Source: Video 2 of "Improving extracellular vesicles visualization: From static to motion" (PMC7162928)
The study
The authors work on protocols for isolating, dye-labelling and imaging extracellular vesicles (EVs). EVs collected from medium of one non-small cell lung cancer line (CRL-5908) are given to another (CRL-2868), which is imaged by confocal microscopy, fixed or alive.

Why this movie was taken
It is one of three live-cell time-lapses, this one a composition of images from the edge of a growing group of unfixed CRL-2868 cells. EVs stained with the lipophilic membrane dye PKH67 (green) were added at 20 µg/ml five hours before imaging. SiR-actin (blue) labels the actin cytoskeleton; Hoechst labels nuclei (grey/white here; this colour is inferred from the stains used). Spinning disk confocal, 60× water objective, 37 °C; 20 planes 1 µm apart, each location revisited every 5 min; played at 5 frames/s. The video was edited to a chosen field and time window. Whether frames are projections is not stated for this video. No clock or scale bar is visible in the supplied frames.

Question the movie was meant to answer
Where is the green EV signal relative to the cells at the edge of the group, and does its position or amount change over time?

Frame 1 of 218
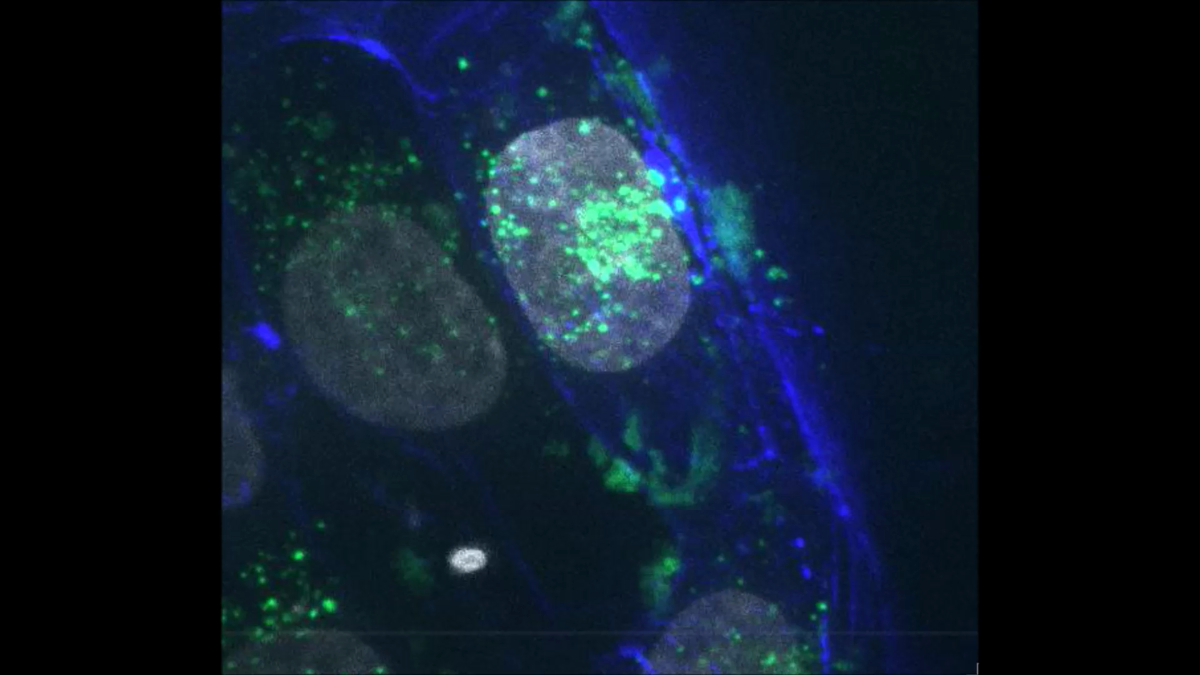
These lung cancer cells are five hours into taking up vesicles shed by another lung cancer line, and much of the PKH67 already lies in their perinuclear regions. In other cells, EVs bind the surface, enter mainly by endocytosis, which often depends on actin, and travel along microtubules to late endosomes and lysosomes near the nucleus. The movie asks where the label sits at the group's edge and whether it moves or accumulates. PKH67 reports labelled lipid, not intact EVs: it can outlast the vesicle, pass into host membranes or form dye aggregates.

At the margin, SiR-actin marks long bundles parallel to the free edge, probably contractile cables that hold the border taut. The edge cell beside them carries a dense cluster of PKH67 puncta over its nucleus, most likely endosomes or lysosomes each holding many EVs. The overlap does not show entry into the nucleus, because these organelles may lie above or below it. Neighbouring cells hold fewer, more scattered puncta, so the load differs between cells. Broader, hazier PKH67 patches lie along the actin-rich border and elsewhere, perhaps EV or dye clumps on the surface or substrate. The small, intensely Hoechst-stained body is possibly a condensed nuclear fragment. One frame cannot show movement or uptake rate.

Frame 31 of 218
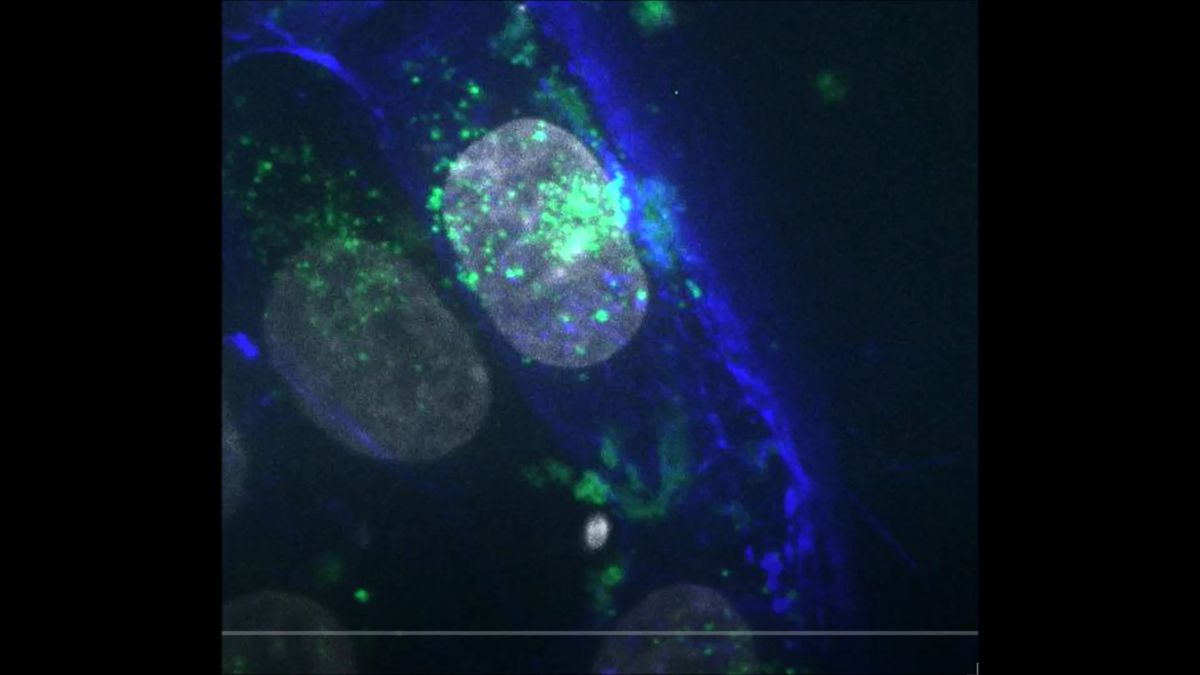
The edge cell shifts its main cluster of PKH67-bearing organelles against the edge-facing flank of its nucleus rather than visibly taking up more label. The cluster tightens there and puncta over the nucleus's opposite end roughly halve, but those along the other flank and in the cytoplasm keep their number, so this is local rearrangement rather than a general gathering. Dynein probably hauls some late endosomes and lysosomes toward the centrosome, although a change in their depth could look similar. In the neighbouring cell, puncta also collect at one end of the nucleus. In the lower interior cell most leave the imaged plane or disperse, so this loss does not show degradation.

The border shifts inward with its nucleus, somewhat more than the interior cells, and its separate actin bundles merge into a broader band with clumps at its lower end. This suggests contractile retraction, on top of some drift. The hazy PKH67 patch travels with the border and overlaps actin more, so it is probably stuck to the cell surface, not the substrate. The Hoechst-bright body wanders and turns erratically, which fits loose apoptotic debris.

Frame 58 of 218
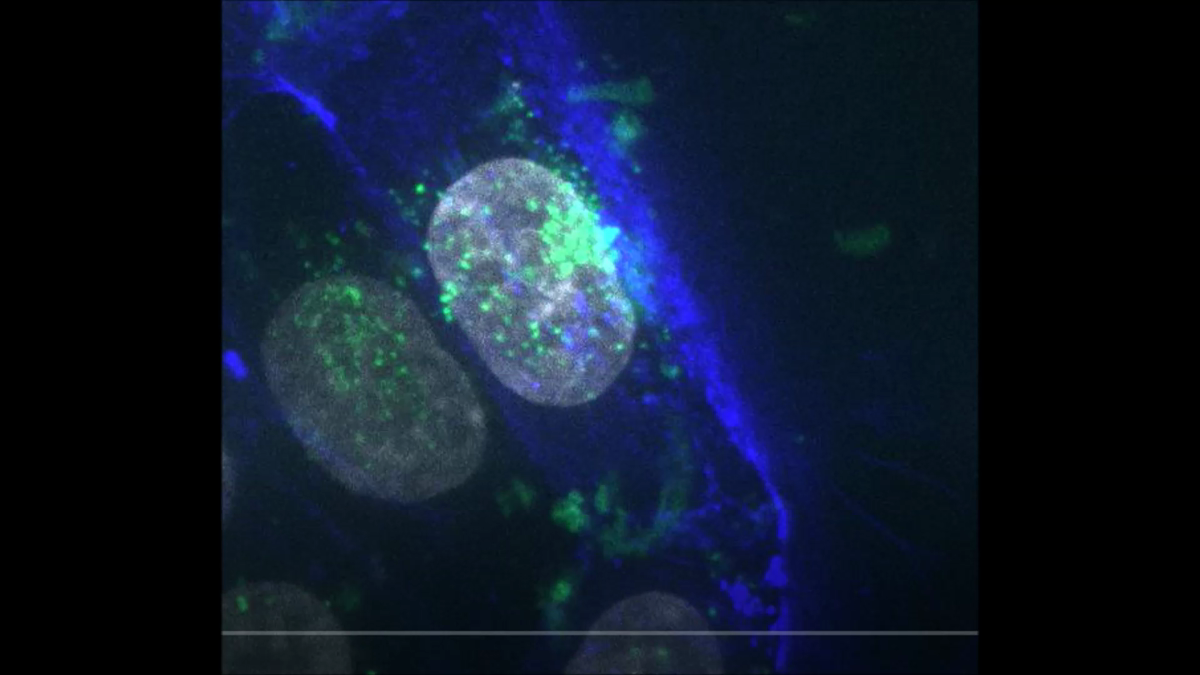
The edge cell keeps its PKH67-bearing organelles in a stable perinuclear pool. The cluster tightens a little and travels with the edge-facing flank of the nucleus, while the surrounding puncta keep rearranging. Dynein-driven traffic balanced by outward steps would hold late endosomes and lysosomes there, though the movie marks neither motors nor organelles. In the neighbouring cell, puncta shift from the cytoplasm beyond one end of the nucleus to over it, moving farther than the nucleus itself. Total label shows no clear rise, so redistribution still explains more than new uptake.

The border's actin band thickens beside the edge nucleus and draws inward lower down, consistent with continued contraction. The hazy PKH67 patch, earlier bulging outward, now lies between band and nucleus; it may have been swept back on the surface or internalised. Other hazy clumps slide along the border or drift through the cell-free space independently of the cells, as loose EV or dye aggregates would. The Hoechst-bright body crosses the border and leaves, supporting free debris.

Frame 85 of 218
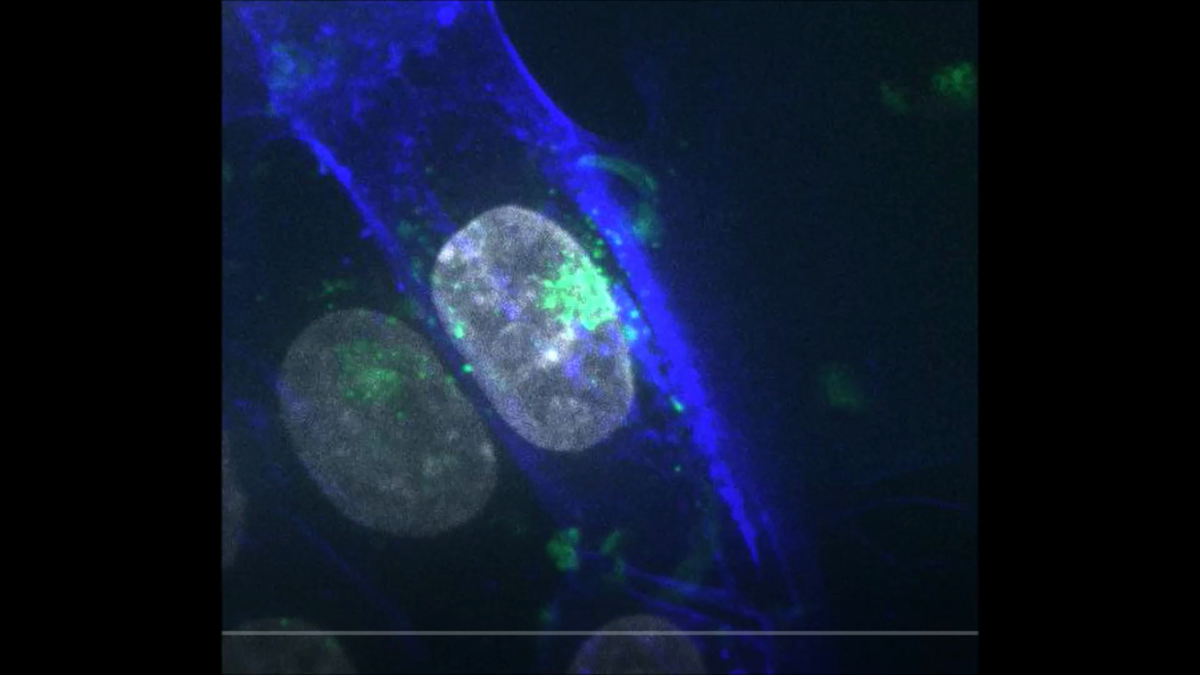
The edge cell loses about half of its scattered PKH67 puncta, while the pool beside the edge-facing flank of its nucleus keeps most of its signal. The pool becomes a larger share of what is visible but dims slightly rather than gaining, so the frames do not show the missing organelles being hauled into it. The neighbouring cell's puncta similarly contract from a broad scatter into a dimmer, blurred patch, and a hazy PKH67 clump below the edge nucleus fades by about a fifth. Bleaching or a shift in the imaged depth probably contributes, and neither new uptake nor degradation is shown.

The border's actin condenses into a straighter, smoother cable and the margin beyond the nucleus curves inward, as expected if myosin tension shortens the edge between adhesions. The nucleus slides along the cell's long axis, but the clump below moves with it almost as far, so most of this is drift.

The hazy patch between cable and nucleus fades, leaving small puncta along the cable's inner side; dispersal, internalisation or loss from focus could explain this. Outside, an elongated PKH67-bearing body pivots and bends while staying at the border, suggesting a tethered aggregate or membrane strand.

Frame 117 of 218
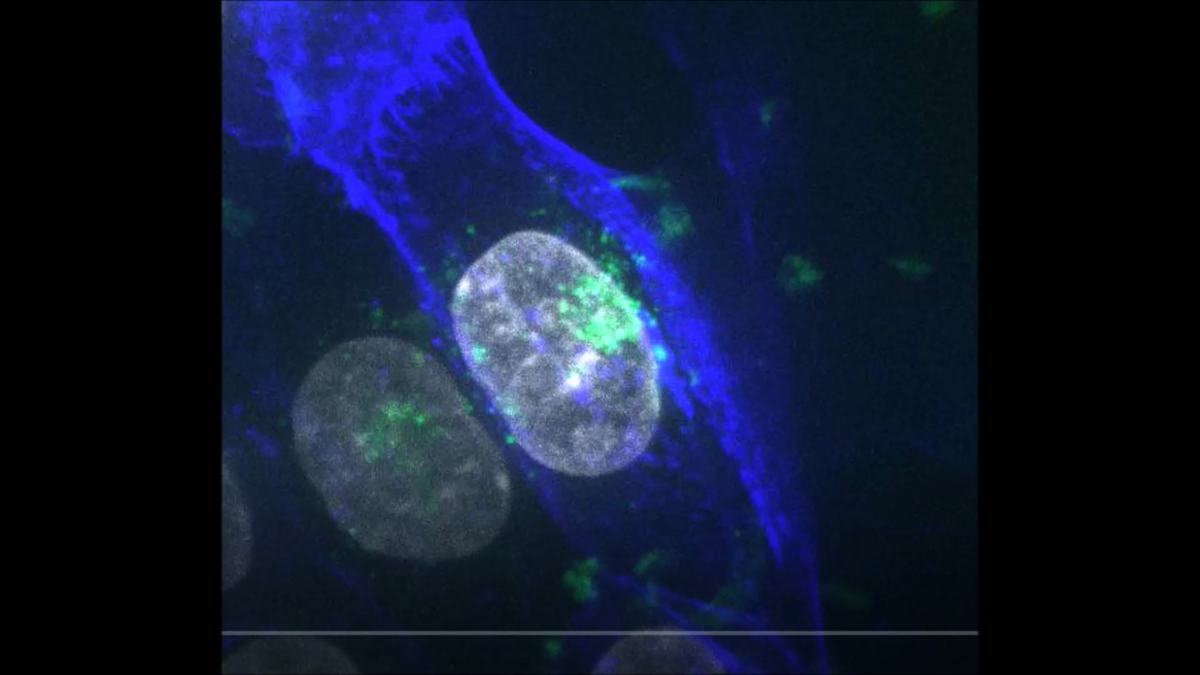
The edge cell is remodelling its actin while holding its PKH67-bearing organelles beside the nucleus. At its upper end, SiR-actin brightens into a dense meshwork with a comb of fine fibres facing the nucleus, probably newly bundled filaments or retraction fibres, though an overlapping neighbour could contribute. The free margin beside it bows inward relative to the nucleus by about 15% of the nuclear length, as continued contraction would do. Beside and below the nucleus, the smooth border cable instead frays into a broader, ragged band, so tension is probably not uniform along the edge. Faint actin beyond the border strengthens and outlines a rounded, signal-poor gap, perhaps a thin lamella or another cell's process.

The main PKH67 pool keeps its position on the nucleus but becomes slightly looser and more granular, with puncta still moving around it. In the neighbour, the blurred patch resolves into a cluster nearer the nuclear centre. Continued endosome traffic or a focus shift could explain this; neither cell shows clear net uptake. The nuclei and a lower clump shift together, so most of that displacement is drift.

Outside, the curved PKH67-bearing body shortens to a stub beside a separate-looking clump, consistent with a flexible, tethered aggregate or strand.

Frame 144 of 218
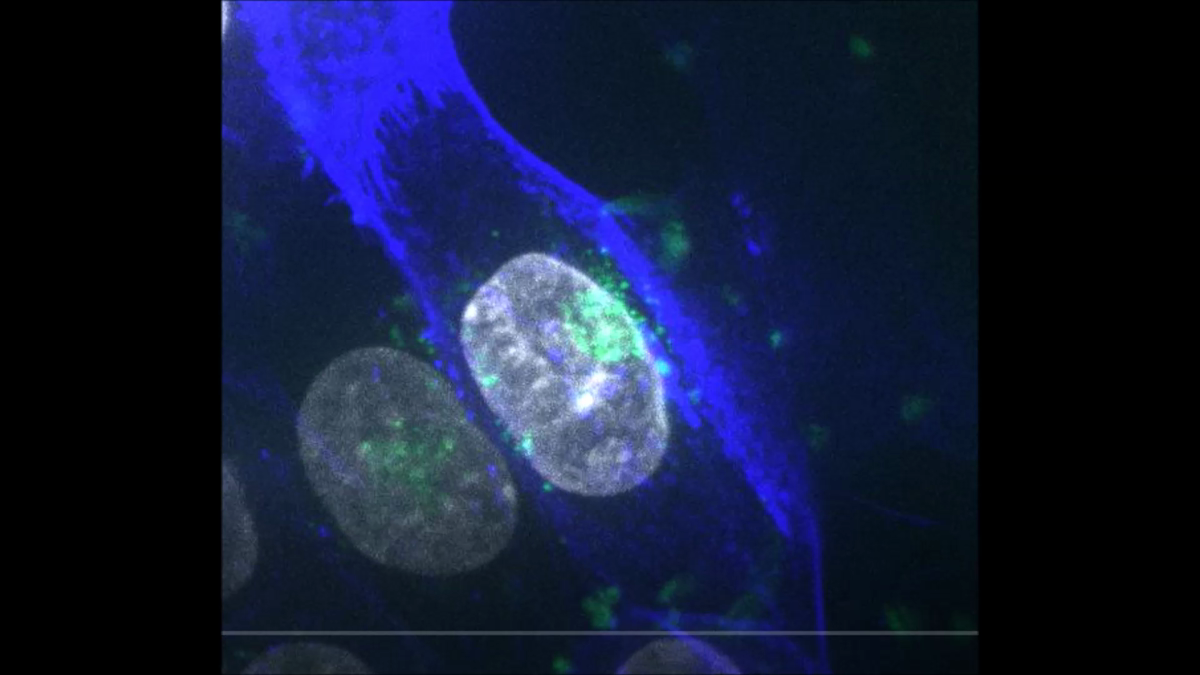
The edge cell keeps concentrating actin at its upper end, while its PKH67-bearing organelles hold their place beside the nucleus. There the SiR-actin meshwork fills into a nearly continuous dense sheet, and its comb coarsens into shorter, tapered bundles that still face the nucleus. The free margin beside it bows further inward, against the general drift, which probably reflects myosin contraction; local thickening or cell overlap could also brighten the actin. Beyond the border, a brighter actin streak breaks up into a few spots, but the faint actin around it persists and strengthens slightly, which fits a thin sheet rearranging rather than a process retracting.

The main PKH67 pool and the small puncta on the nucleus's opposite flank move with the nucleus, so the actin change does not visibly displace them. The neighbour's cluster becomes hazier without clear gain.

Outside, the PKH67-bearing stub briefly appears as a compact clump, then as an arc reaching toward the adjacent clump. This supports a flexible strand or aggregate tethered to the border, whereas other clumps come and go freely.

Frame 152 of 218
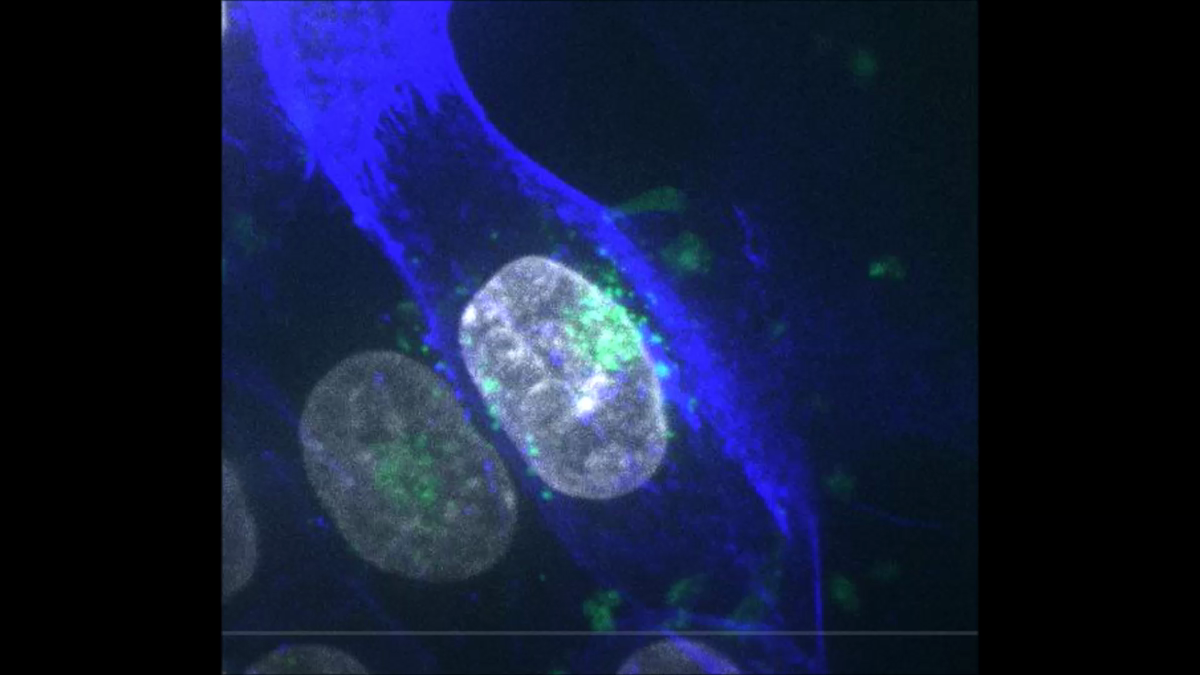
The edge cell holds its PKH67 pool and actin architecture nearly steady, with only local organelle rearrangement. The pool against the nucleus's edge-facing flank keeps its extent and signal, with puncta still crowded toward the cable, while a clump on the opposite flank resolves into a spaced row along the nuclear margin. Short-range endosome traffic probably explains this. The neighbour's cluster loses its brighter outlying puncta and looks more compact, which inward movement or focus could produce; neither cell shows clear net uptake.

Outside, the PKH67-bearing arc swings into a straight, outward-pointing wedge, its narrow end still at the border, while the adjacent clump shifts separately. This strengthens the case for a flexible tethered strand or aggregate, whereas loose clumps appear and vanish. The actin spots beyond the border now form a thin thread within the faint surrounding actin.

All of this comes in one step, as a single new time point would, so the stillness afterwards is a held image rather than a cellular pause.

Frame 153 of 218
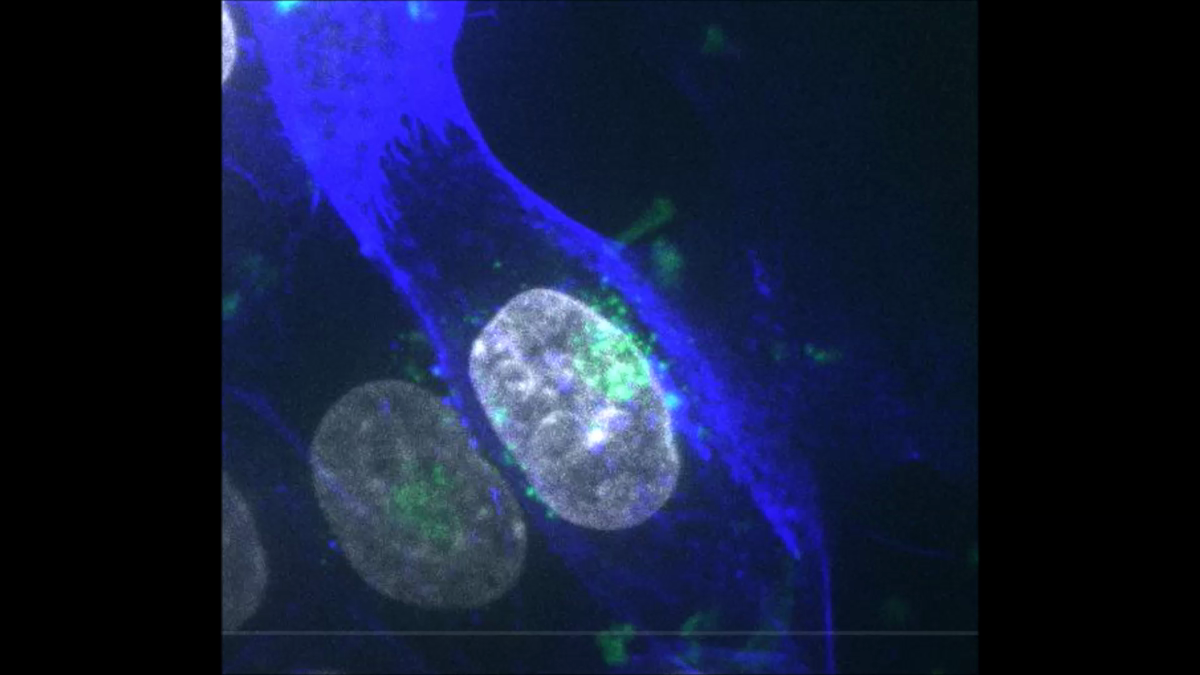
The cells hardly change in this single step. Both nuclei, the border cable, the lower clump and the actin thread beyond the border shift together by almost the same amount, which points to stage drift or a cut in the edited sequence rather than migration.

Relative to its nucleus, the edge cell's PKH67 pool stays on the cable-facing flank at similar brightness. On the opposite flank, the small puncta are re-spaced along the nuclear margin, as short-range endosome movement or a slight focus change would do. The neighbour's cluster also keeps its place, so neither cell shows net uptake.

Outside, the PKH67-bearing wedge narrows into a straight rod and swings about its anchored base, while the clump beside it draws nearer the border. This again fits a tethered strand; other clumps shift independently, as loose debris would.

PKH67 spots overlapping the dense actin at the upper end come into view with the shift, so they are not evidence of fresh accumulation.

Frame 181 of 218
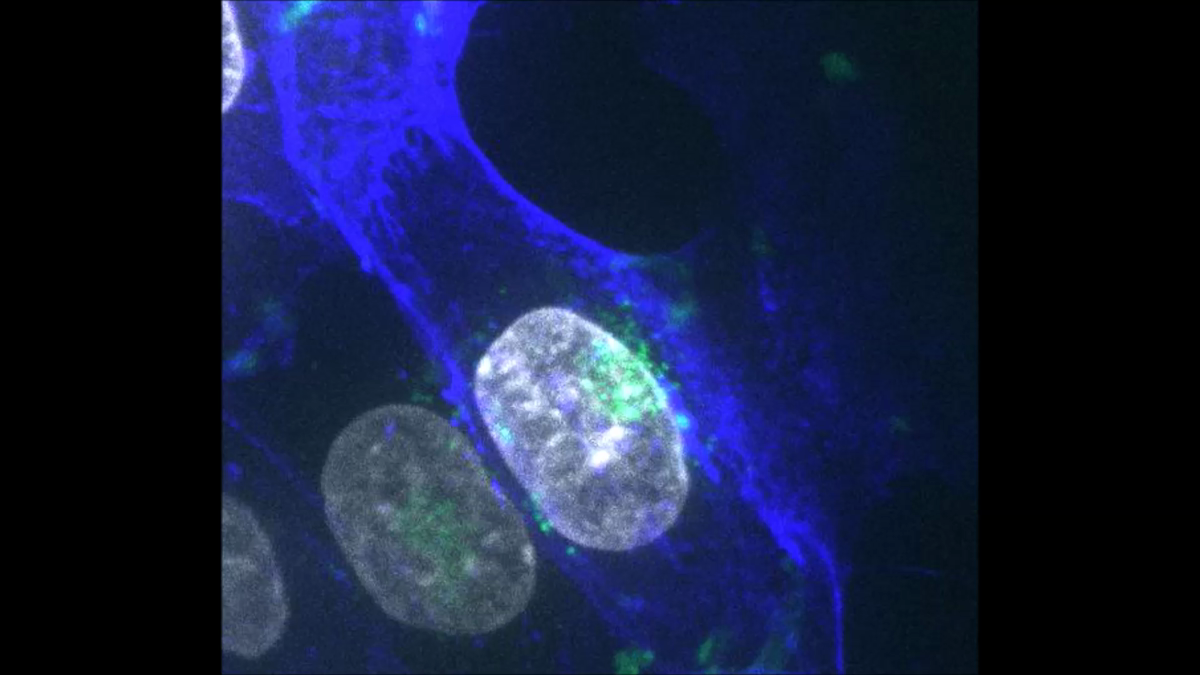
The edge cell opens up its dense actin sheet while its PKH67 pool stays beside the nucleus. At the upper end, SiR-actin thins into a mesh with gaps and separate bundles, probably as filaments disassemble or the cortex relaxes and spreads. Faint actin beyond the border strengthens meanwhile, so bleaching alone does not explain the change, though a focus shift might.

Beside the nucleus, the cable blends outward into this faint actin, which borders a rounded, signal-poor gap and surrounds the earlier thread. The thread therefore probably belongs to a thin lamella, from this cell or another, so the cable may not be the true outer edge.

The PKH67-bearing rod stands up, appears shortened, bends into a hook and then folds down as a faint arc reaching from its base at the border toward its companion clump. It stays attached throughout, as a flexible tethered strand seen at changing angles would. The clump itself moves inward over actin, and internalisation of either is not shown. The main pool and opposite-flank puncta follow the nucleus, and the neighbour's cluster becomes more diffuse, again without clear net uptake.

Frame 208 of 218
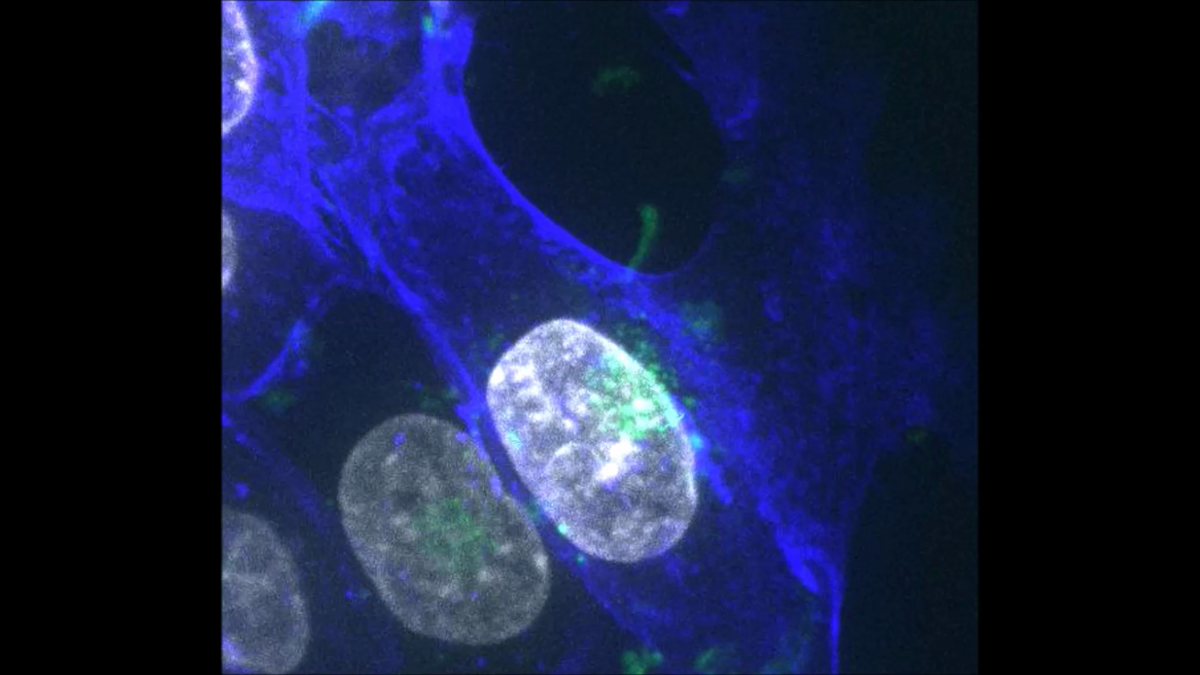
The edge cell and its neighbours continue to reorganise cortical actin, while the edge cell's PKH67 pool stays against the cable-facing flank of its nucleus. At the upper end, the SiR-actin mesh progressively clears into a rounded, actin-poor area framed by thick bundles, and its comb loses definition. Local disassembly with filaments gathering into the rim would do this, though a focus change could contribute. Along the interior seam, actin separates into parallel strands with narrow gaps, probably the two cells' cortices becoming distinguishable, while the adjoining cell's actin brightens. The lamella around the outer gap also becomes clearer, so actin is not fading everywhere.

The PKH67-bearing strand rises, bends, shrinks to a compact spot and then a short streak at its base, and extends again from nearly the same place. A tethered strand tilting toward and away from the imaged plane would look like this.

The nuclei shift together late on, mostly drift. The edge cell's pool looks hazier while its signal stays about level, partly because the Hoechst signal beneath it brightens and hides puncta; those beyond the nuclear margin remain distinct. The neighbour's cluster persists, again without clear net uptake.

